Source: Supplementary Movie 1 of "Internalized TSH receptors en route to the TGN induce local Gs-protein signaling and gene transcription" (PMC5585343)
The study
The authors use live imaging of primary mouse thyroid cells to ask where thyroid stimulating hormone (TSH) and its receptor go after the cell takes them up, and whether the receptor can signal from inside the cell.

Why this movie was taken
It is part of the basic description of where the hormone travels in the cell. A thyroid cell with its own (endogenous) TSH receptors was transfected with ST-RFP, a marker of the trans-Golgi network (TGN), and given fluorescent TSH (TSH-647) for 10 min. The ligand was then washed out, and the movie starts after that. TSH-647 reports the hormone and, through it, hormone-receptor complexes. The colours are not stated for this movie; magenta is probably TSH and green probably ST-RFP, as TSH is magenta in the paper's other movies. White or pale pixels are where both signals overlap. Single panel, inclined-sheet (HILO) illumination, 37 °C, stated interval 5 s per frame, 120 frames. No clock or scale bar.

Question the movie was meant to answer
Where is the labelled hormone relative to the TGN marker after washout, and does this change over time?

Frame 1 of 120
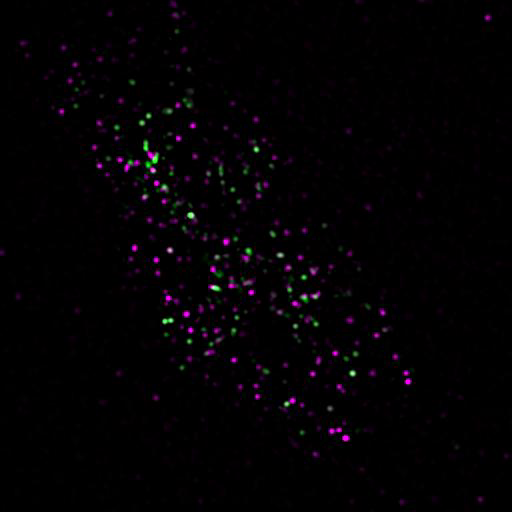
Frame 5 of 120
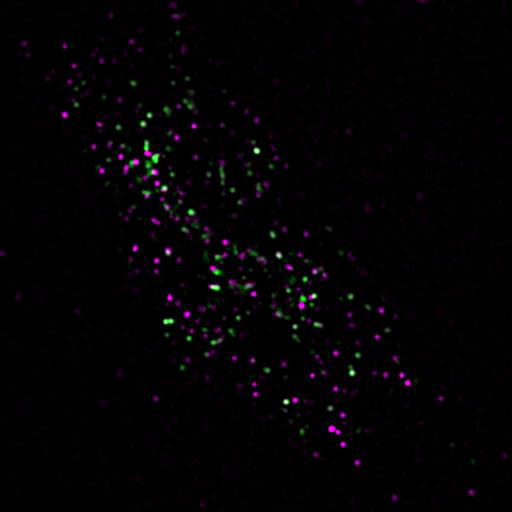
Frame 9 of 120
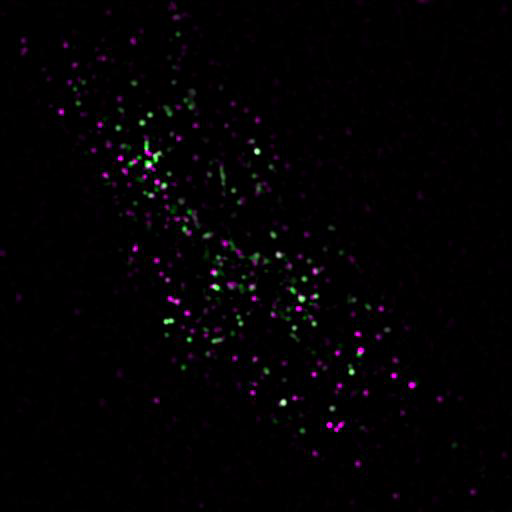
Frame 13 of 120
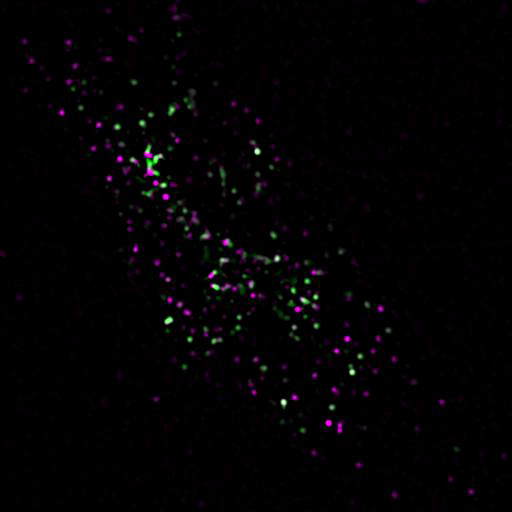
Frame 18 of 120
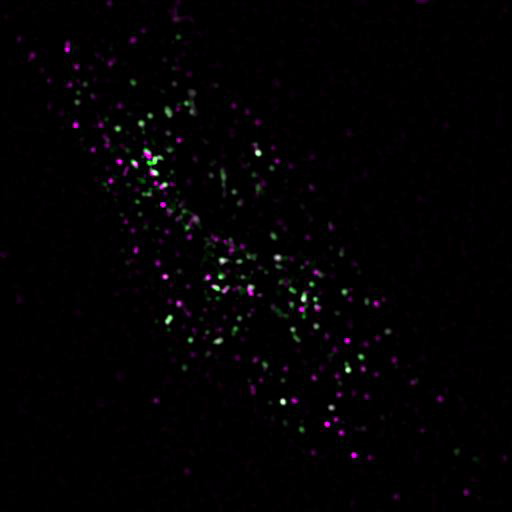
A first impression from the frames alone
Some peripheral ST-RFP spots that collect TSH may be late endosomes or lysosomes rather than TGN. Frames: the TGN marker is spread as many compact spots through the cell body. Several are round, nearly immobile for minutes and progressively enriched in TSH. Established knowledge: some red fluorescent proteins resist acid and proteases and can persist in lysosomes after their fusion partner is degraded, and a far-red dye can also outlive its ligand there. Inference: slow, monotonic TSH gain by compact marker-positive spots is what degradative accumulation would look like, as well as TGN delivery. If so, the rise in overlap combines two destinations with opposite consequences for receptor signalling. The shift around the main cluster would remain the better TGN candidate.

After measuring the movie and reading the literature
Peripheral Golgi-marker spots whiten like all the others
In one thyroid cell, small and nearly still Golgi-marker spots away from the centre become relatively richer in hormone, but marker spots near the centre do so as well, and nothing in the movie or the paper tests whether any of them are degradative lysosomes.

After a ten-minute TSH pulse, hormone moves from scattered vesicles onto structures marked by the TGN reporter ST-RFP. The first reader asked whether compact marker spots away from the main cluster might be lysosomes in which both stable RFP and hormone collect. The deciding test, a lysosomal label beside an endogenous TGN label, was not done in the files I searched and cannot be done on this movie.

What is seen, in one cell: two lower-end spots last all 120 frames, barely move and become relatively richer in hormone. In spot A the hormone signal rises with steady marker; in spot B it rises only early, together with marker. Among 33 independent full-length tracks the hormone-to-marker ratio rises in 16 of 19 peripheral and 12 of 14 central ones, by the same factor (1.67 and 1.62). Absolute hormone signal, however, is not significantly up at the periphery (12 of 19, p=0.24), whereas it rises 1.89-fold centrally; marker signal falls in 15 of 19 peripheral tracks. Round and elongated spots behave alike. Whitening is thus no fingerprint of a degradative destination.

How real is it? The Methods describe histogram-matching bleach correction, which assumes a stable distribution. I first thought this explained most of the gain. A rank test, immune to monotone rescaling, went against me: hormone rank rose in 29 of 33 tracks. Correction alone does nothing in simulation; it needs bleed-through, and then approaches but does not match the movie. A partly optical contribution remains possible. Real transfer is clearest centrally, where one element gained hormone at nearly constant marker and Movie 2 shows docking.

I therefore favour the paper's own account (Fig. 1c,d), with the peripheral spots as dispersed TGN-derived elements (about 60%). Punctate endogenous TGN46 makes that plausible. Few hormone vesicles were seen arriving at A or B, which weakens it.

The lysosome reading keeps about 15%. The tag is monomeric RFP, a lysosome-resistant type, and the same group's immuno-EM found TSH in late endosomes and probable degradative vesicles at 30 min. Against it stand the absence of any periphery-specific ratio gain and the falling marker. Bright RFP-poor hormone spots exist, but only 2 of 29 at the end, so they decide little. Rab5 and Rab11 were tested; I found no Rab7, LAMP1 or acidity test.

What remains is a modest caution, limited to this cell: cluster and periphery were pooled in the published score, and they differ in absolute hormone gain.

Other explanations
1. Late endosome/lysosome with persistent RFP (the reader's reading), about 15%. Test needed: LAMP1/LysoTracker plus TGN46; not run by the authors in the text and files I searched, and cannot be run here. For: tag is monomeric RFP on a 37-residue ST fragment; such red tags persist in lysosomes (PMC3931630); TSH was found in late endosomes and probable degradative vesicles at 30 min (PMC2718703); few visible arrivals at A and B. Against: ratio gain no greater at the periphery or in round spots; marker G falls in 15/19 rather than persisting (bleaching or focus could also do this); 2 of the 29 brightest TSH spots in frame 120 are ST-RFP-poor (G/R 0.06, 0.11) while 27 are ST-RFP-rich, which is weak evidence either way; the group's earlier paper cites TSHR recycling without lysosomal targeting.

2. Mainly optical: small bleed-through amplified as TSH-647 bleaches and histograms are matched, about 20%. For: linear, cell-wide rise; low-end R/G floor 0.17 -> 0.60; simulations approach the end state at the highest bleed-through. Against: those values give a floor of 0.98, not 0.60; green-only pixels with R=0 at Movie 2 frame 1 (could be hidden by FFT filtering); BFA cells remain largely green and magenta; R changes independently of G at central elements. Test needed: ST-RFP-only cell in the 647 channel; none found.

3. Focus change: fits the joint early R and G rise in A and B and perhaps the falling peripheral G, but not the R/G change. About 5% as main cause.

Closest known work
Nearest opened: PMC2718703, same group and cell type. Immuno-EM at 30 min puts TSH-Alexa488 in early and late endosomes and denser, probably degradative vesicles. Same: hormone can reach a degradative-looking compartment. Differs: no ST-RFP; it also cites TSHR recycling without lysosomal targeting.
- PMC3931630 (opened): mRFP/mCherry persist in lysosomes and mCherry is released from fusions there. Same caveat; different fusions.
- PMC10085801 (opened): stable red tags can falsely report lysosomal localisation; C. elegans.
- PMC7871415 (opened): histogram matching assumes a stable distribution of fluorescence.
- PMC7949161 (abstract in search only): post-Golgi transport of ST3GAL4, a different sialyltransferase.
Left as new: only a periphery-versus-centre comparison in one cell (same R/G fold, less absolute gain, falling marker). It does not identify the spots. I found no paper testing ST-RFP against lysosomes in thyroid cells.

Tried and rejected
Display correction alone: rejected, since R rank rises in 29/33 tracks and matching without bleed-through changes nothing. Bleed-through plus bleaching plus matching as sole cause: not favoured, not excluded. Periphery-specific or round-spot-specific ratio gain: not found. Faded margin spots as a clean bleaching reference: unsafe, since some are passing vesicles. Bright ST-RFP-poor spot: tracking jumped near frame 112, so only single-frame G/R is used. A check crashed part-way; redone in checks. Spot C lost near frame 50.

